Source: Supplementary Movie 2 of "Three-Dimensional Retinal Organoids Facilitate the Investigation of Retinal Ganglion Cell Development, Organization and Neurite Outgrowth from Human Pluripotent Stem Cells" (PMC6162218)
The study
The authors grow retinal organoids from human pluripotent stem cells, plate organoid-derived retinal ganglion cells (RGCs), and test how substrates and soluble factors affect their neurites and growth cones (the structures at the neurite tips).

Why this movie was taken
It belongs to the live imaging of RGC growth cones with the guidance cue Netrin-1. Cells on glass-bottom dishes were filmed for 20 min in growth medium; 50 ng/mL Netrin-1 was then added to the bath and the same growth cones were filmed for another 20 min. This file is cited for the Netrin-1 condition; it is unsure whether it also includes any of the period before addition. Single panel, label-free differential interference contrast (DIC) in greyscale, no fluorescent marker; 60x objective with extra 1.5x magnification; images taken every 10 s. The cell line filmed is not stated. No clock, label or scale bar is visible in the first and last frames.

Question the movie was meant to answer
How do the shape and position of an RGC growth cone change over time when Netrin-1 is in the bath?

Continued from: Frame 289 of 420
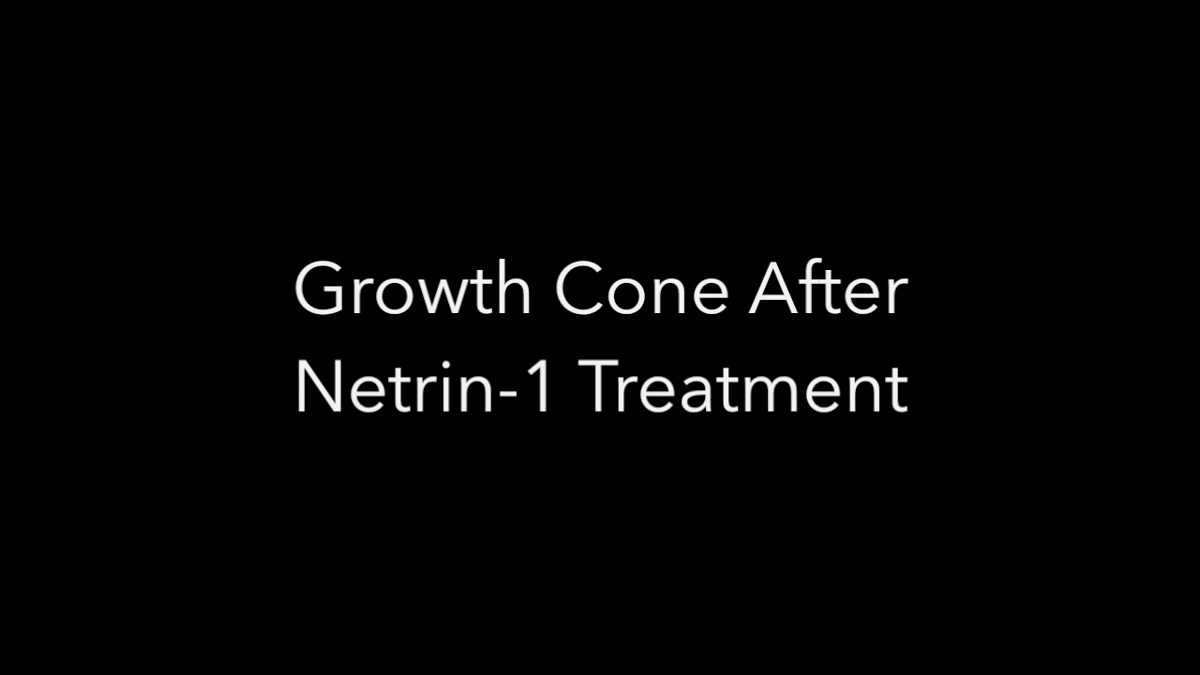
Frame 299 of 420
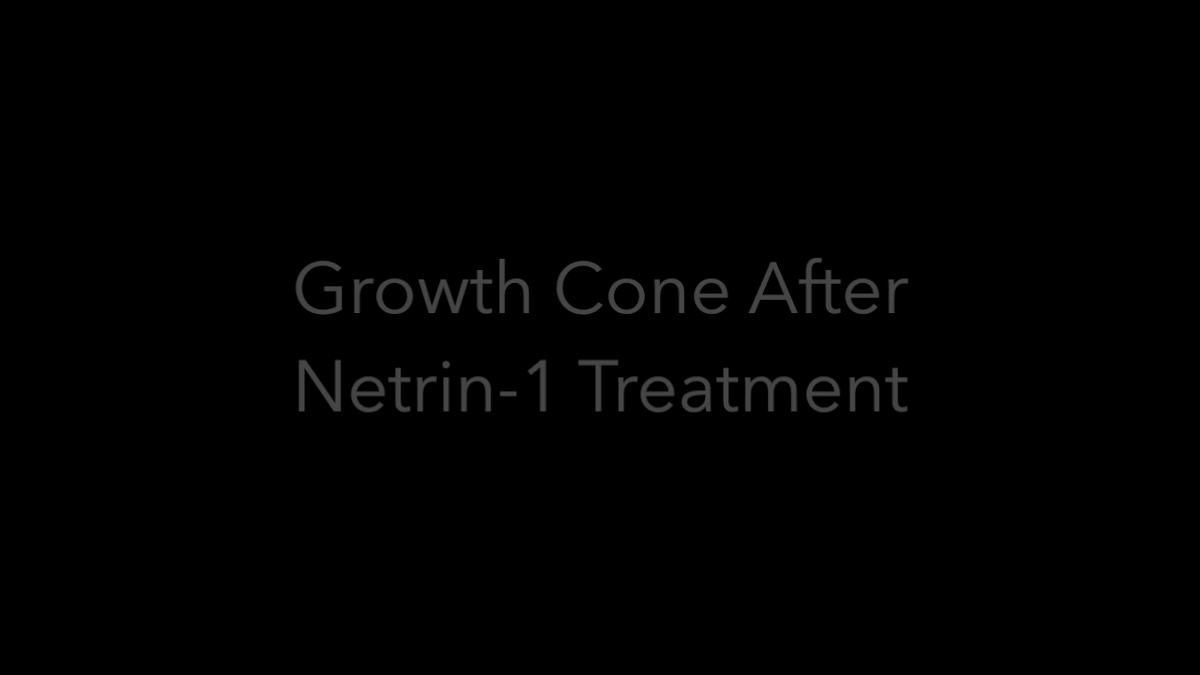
The growth cone is still out of view while the title fades, so these frames show nothing of its response to Netrin-1, and its state in the cue remains unknown. The treated footage has presumably not yet begun.

When cells return, the first need is to confirm that this is the same cone, using the shaft, the rounded body and the branched neighbouring neurites as landmarks. If they match, the position of the shaft's end relative to those neighbours would show whether the neurite gained or lost ground across the unfilmed gap, though not when or why. That position is more telling than the front's outline, because the shaft's end stayed nearly still while the untreated front kept ruffling.

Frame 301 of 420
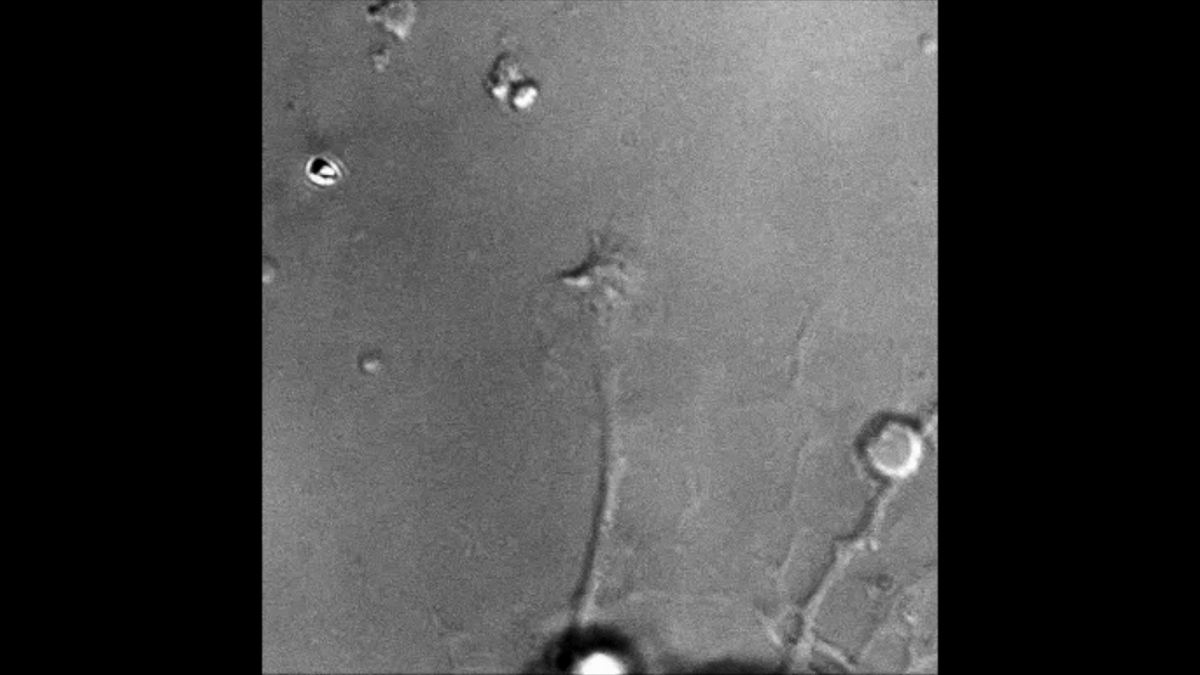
The growth cone is alive and still spread at the start of the treated footage, so it has not collapsed in Netrin-1. The shaft rising from the thick rounded body, with a rounded cell and branched neurites beside it, makes this probably the same neurite.

Its front carries one steep fold on the flank facing open substrate, several short, fine projections fanning forward, probably filopodia or fold edges, and a lumpy zone behind. The shaft fades well before that relief, so a thin, flattened neck probably links them. Actin-driven protrusion is therefore probably continuing, but the untreated cone also made one-sided folds and fine projections, so this outline is not evidence of DCC signalling.

Particles stuck to the glass have kept their places across the title break, and against them the folds still stand within the range the untreated front covered. The rounded neighbour, however, now sits closer to the base of the network by about a third of its width. That displacement may come from tension or from disturbance while Netrin-1 was added, and the time since addition is unknown. Forward movement of the lumpy zone and shaft's end from here would indicate real advance.

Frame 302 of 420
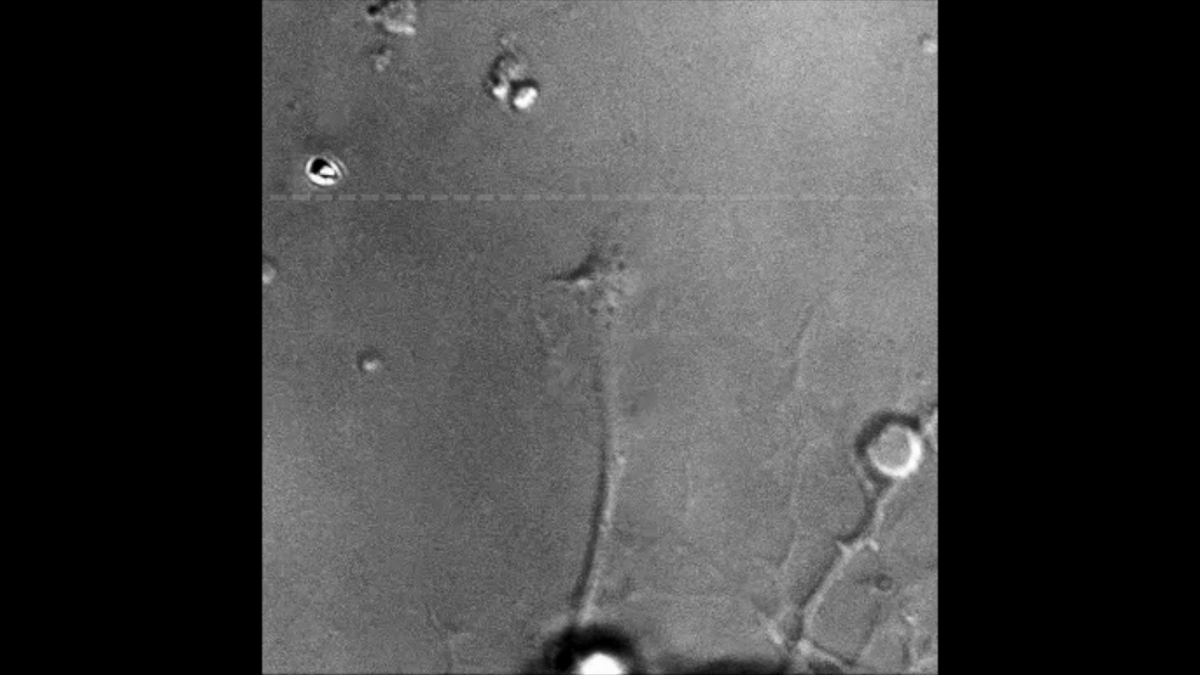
The growth cone partly flattens its front while keeping the fold on the flank facing open substrate. That fold loses much of its steep relief but stretches into a finer point outward, probably as membrane settles onto the glass while a filopodium or fold edge extends from its corner. The fan of fine projections softens, and small round spots stand out in the lumpy zone behind. The same spots were already there an image earlier, and similar ones sat at the neck before the title, so they are probably persistent vacuoles or organelles more than freshly made macropinosomes. A small focus change may add to this, since some neighbouring neurites also change contrast.

The lumpy zone and shaft do not clearly advance, and the front remains short of the reappeared dashed line. One such step matches the untreated cycling and shows neither growth promotion nor collapse in Netrin-1.

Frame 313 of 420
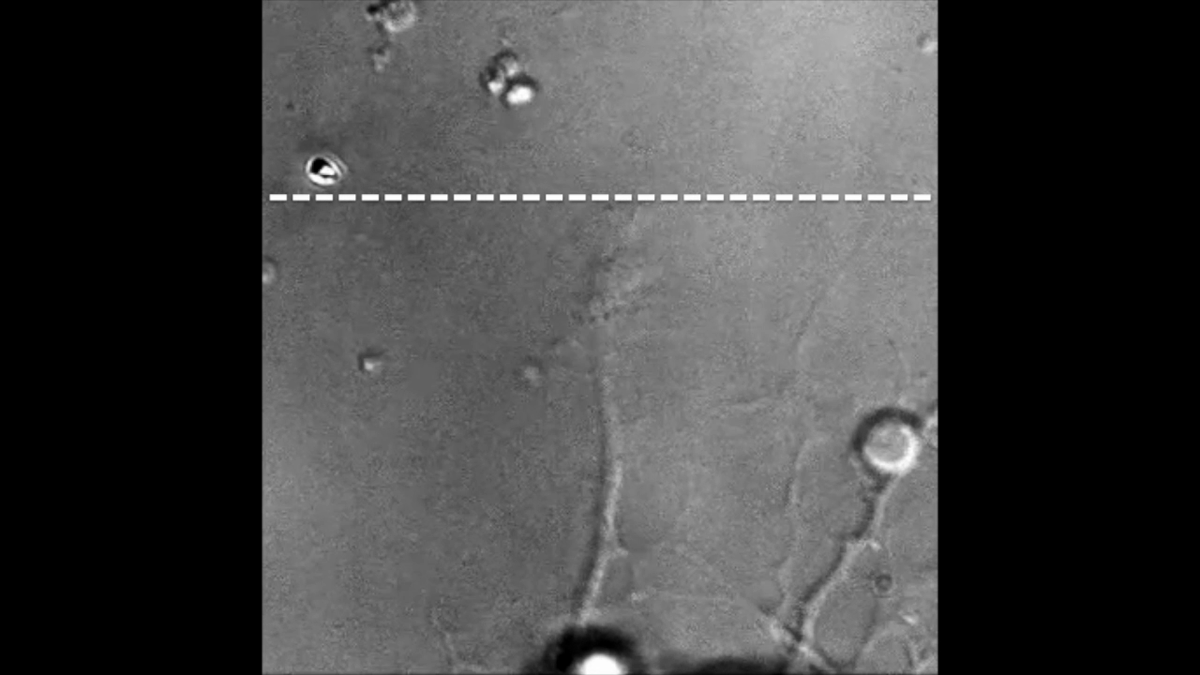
The growth cone clears its flank fold and spreads a thin veil forward, while its shaft remodels too. The fold on the flank facing open substrate first sharpens into a long, steep spike, then breaks up and is gone within a few images. Small lumps next appear farther back on that side of the neck, fading to a faint rounded body. They are probably short-lived ruffles of the side margin, though a fragment drifting past is possible.

Ahead, faint membrane now reaches close to the dashed line, but the granular zone has not moved forward with it. Leading-edge actin has probably pushed out a flat sheet without the central domain following, as before the title.

Nearer the soma, a strand separates briefly from the shaft, then settles into a spur with a fine process toward the neighbouring network. A small spur stood at this place on the shaft before the title, so this is probably an existing side branch or an unzipping thin neurite coming back into view. It is not good evidence for Netrin-1-induced branching.

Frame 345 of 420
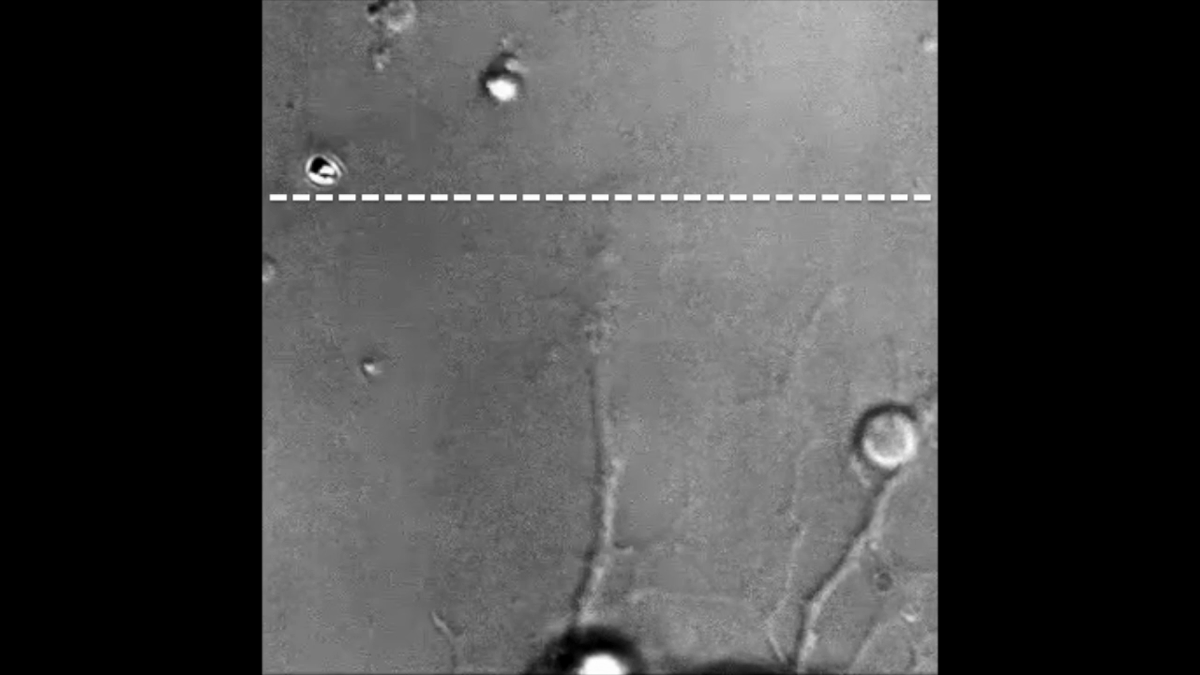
The growth cone thins its front into a sheet that is barely visible, while its granular centre slips back toward the shaft. A short transverse fold and a few lumps rise near the line and ahead of the centre early on, then flatten. The granules later gather farther back, briefly spreading sideways across the neck before narrowing into a cluster. A small lump remains ahead, and from about midway a faint margin can be made out just past the dashed line. It appears as the shaft also sharpens, so a focus shift may have revealed it.

The centre is thus losing a little ground while the periphery stays extended or reaches farther. Inward actin flow and contraction probably carry organelles back, with microtubules failing to hold the space the sheet covers. This does not look like sustained Netrin-1-driven advance, but one modest shift is not collapse.

Along the shaft, beads and the spur thicken briefly and then subside, but the spur and its fine process persist, so they are neither growing into a branch nor clearly pruned. Beside this cell, the rounded neighbour creeps back toward its pre-title position, as if earlier tension were relaxing.

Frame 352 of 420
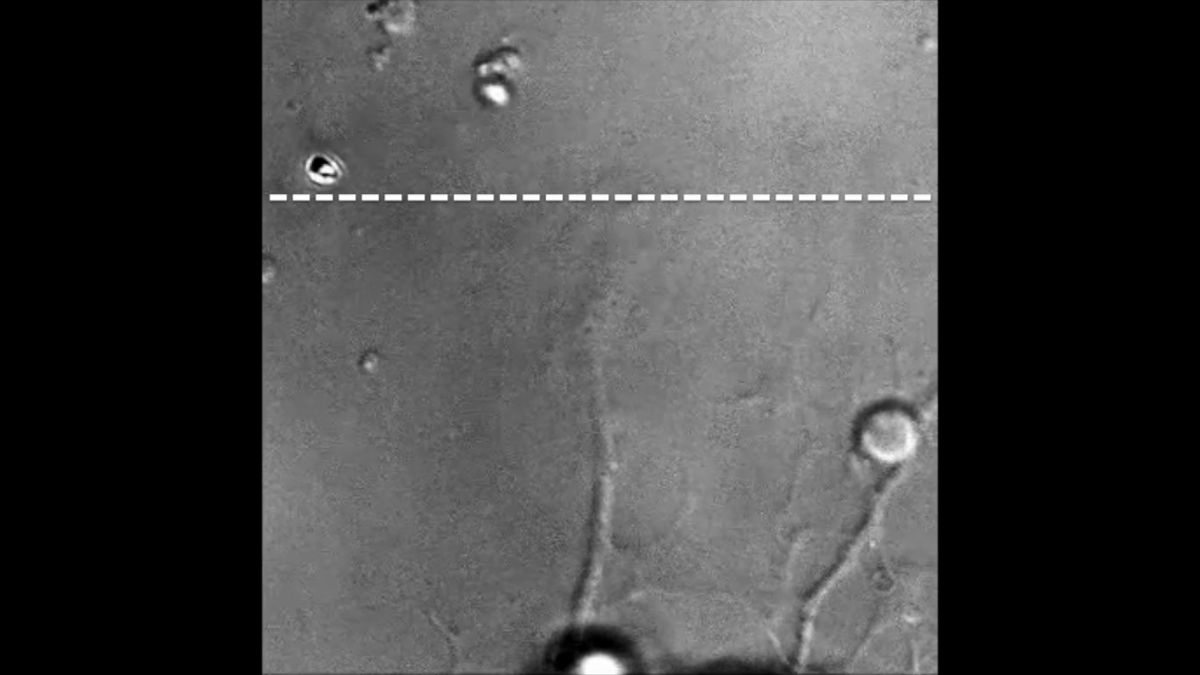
The growth cone stays flat and extended and loosens its granular centre, with no collapse but no clear advance either. The cluster at the neck breaks into a few scattered dots lying slightly farther forward, so the earlier backward slip may be partly reversing. Organelles probably move back and forth here as inward actin flow and microtubule-based transport compete, although DIC cannot identify them. Ahead, faint oblique relief rises close to the dashed line and then largely fades, consistent with another brief, weakly attached ruffle at the edge.

The distal shaft loses contrast, which could mean thinning. However, a thin neighbouring neurite fades as well and a nearby particle changes its profile, so a focus shift probably explains part of this and also limits confidence in the granules' movement. Closer to the soma, the spur still stands on the shaft at about its former size, so this side branch is stable over the interval. Netrin-1 still produces no distinct, sustained response.

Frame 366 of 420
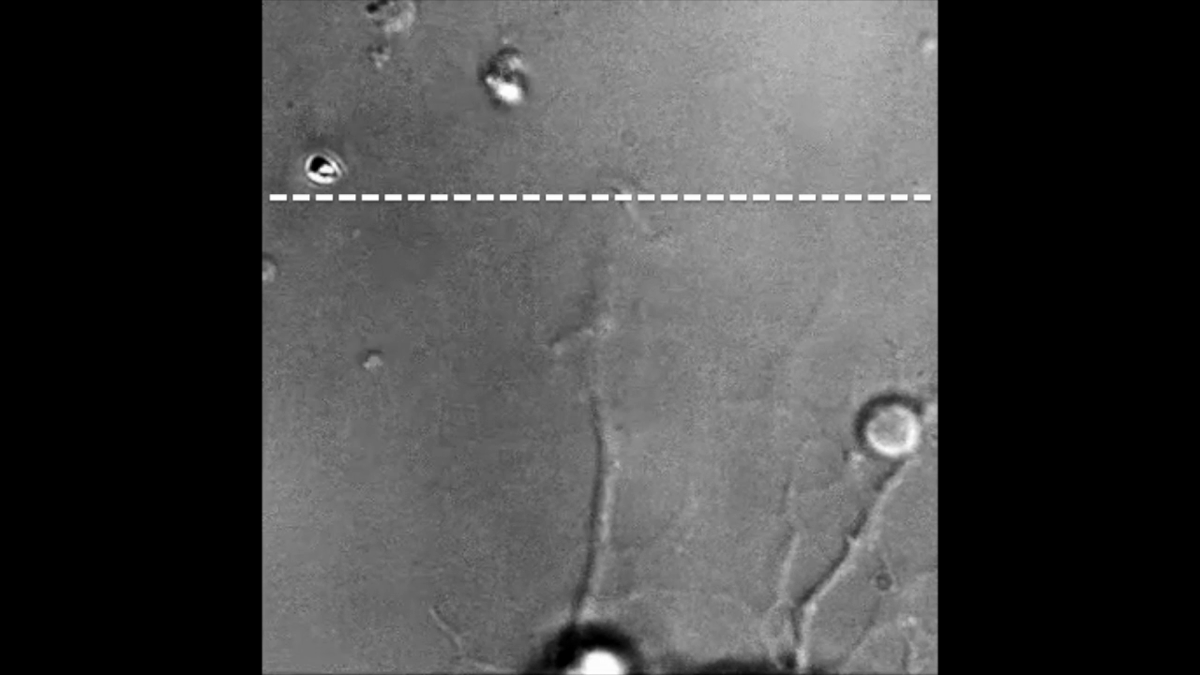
The growth cone now holds its leading edge at or just beyond the dashed line, while its central region stays behind. A steep oblique ruffle crosses the line on the side facing the neighbouring neurites, flattens within a few images, and a similar one rises at nearly the same place at the end. That recurrence suggests the thin sheet persists between ruffles, with actin repeatedly lifting its margin. Because the front stopped short of this line early in the treated footage, the periphery has probably gained a little ground.

Between those ruffles, lumps outline a loop on the opposite flank near the neck, then condense into a short oblique fold. Side membrane may be buckling and gathering inward, possibly enclosing fluid, but DIC cannot show uptake.

The distal shaft regains contrast, so its earlier fading was probably focus rather than thinning. Without a clear advance of the shaft or centre, this is peripheral extension that Netrin-1 might favour, not demonstrated axon growth.

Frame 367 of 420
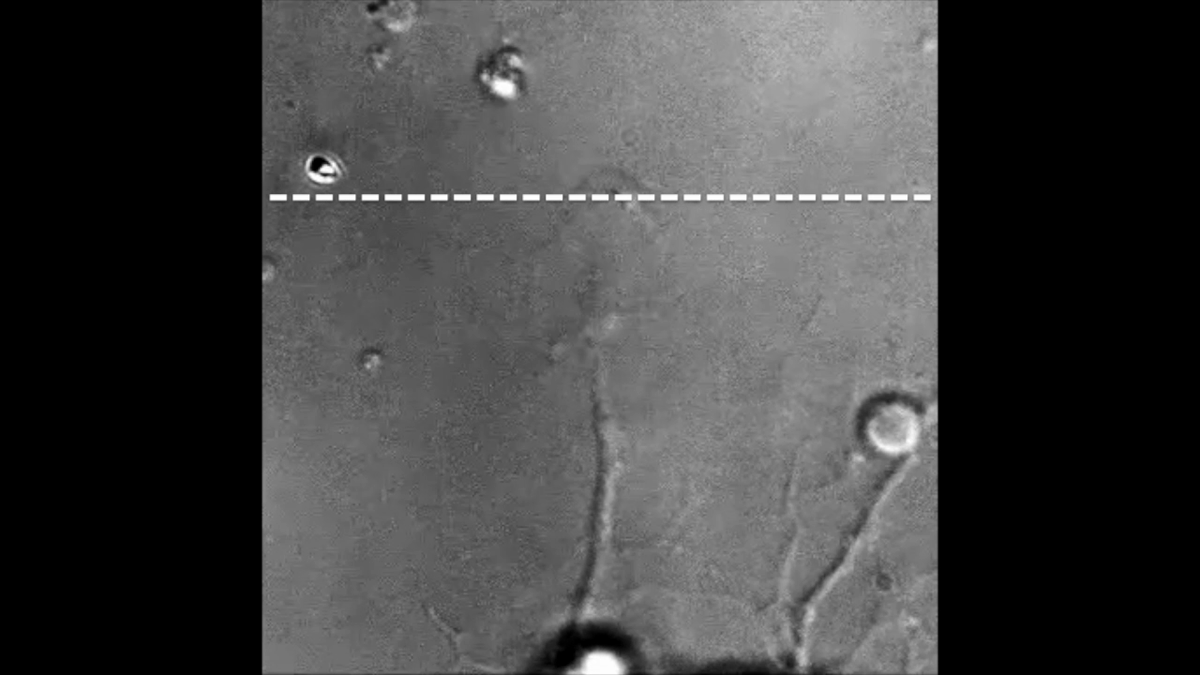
The growth cone now shows a rounded, very thin leading margin just beyond the dashed line, the clearest evidence so far that its sheet extends past it. The steep oblique ruffle there has flattened into this low arc with a small lump at its base, so the fold was probably membrane lifted from a sheet that stays spread. A curved edge is what broad, Arp2/3-type branched actin assembly would produce, rather than a single filopodium, though DIC cannot show the actin.

At the neck, the oblique fold toward open substrate shrinks to a couple of faint dots, probably side membrane settling back down. Neighbouring thin neurites and particles also change contrast, so focus has probably shifted toward the glass; the arc may be newly visible rather than newly extended.

The granular centre and shaft's end stay in place. The gain remains peripheral, compatible with Netrin-1-supported spreading but not proof of it.

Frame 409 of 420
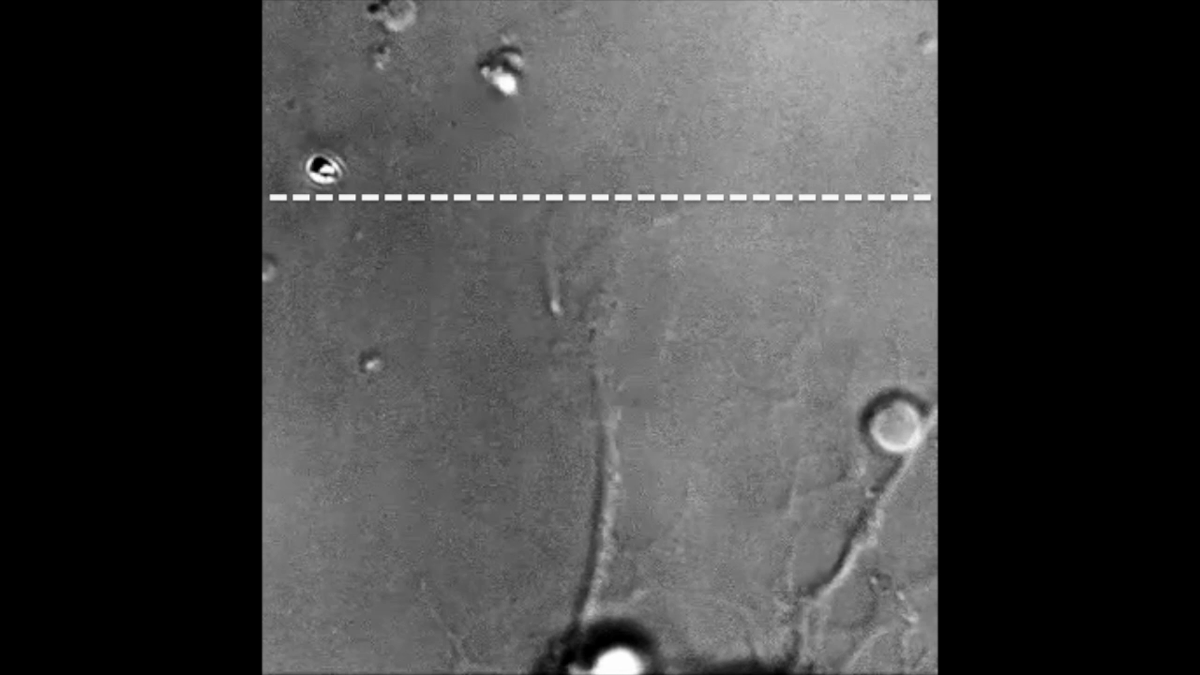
The growth cone keeps working its edge at the dashed line while cycling membrane at its flanks and neck. The arc first folds into a short ruffle on the line and slips back, then a side loop toward open substrate gathers into lumps and a brief steep fold rises and clears on that flank. Next comes the strongest ruffle in several minutes: it rises across the line on the side facing the neighbouring neurites, steepens just behind it and flattens within about a minute, after moving only a short way inward. A very faint margin can still be picked out past the line at times, so the sheet probably stays spread there. Finally, a long, straight fold with a thick rear end stands along the open-substrate flank, probably a side margin lifted by actin or pulled up under tension.

Earlier ruffles in the untreated cone swept nearly to the granular zone. The shorter path here could mean flow is better resisted near the edge, or that low folds are lost from view sooner.

Granular dots now line the axis slightly ahead of the shaft. Microtubules may be carrying organelles forward, but similar forward shifts reversed before.

The thick body drifts gradually toward the neighbouring neurites, whose stem also rearranges, while the shaft stays attached. Netrin-1 has caused no collapse here, and lasting advance remains undemonstrated.

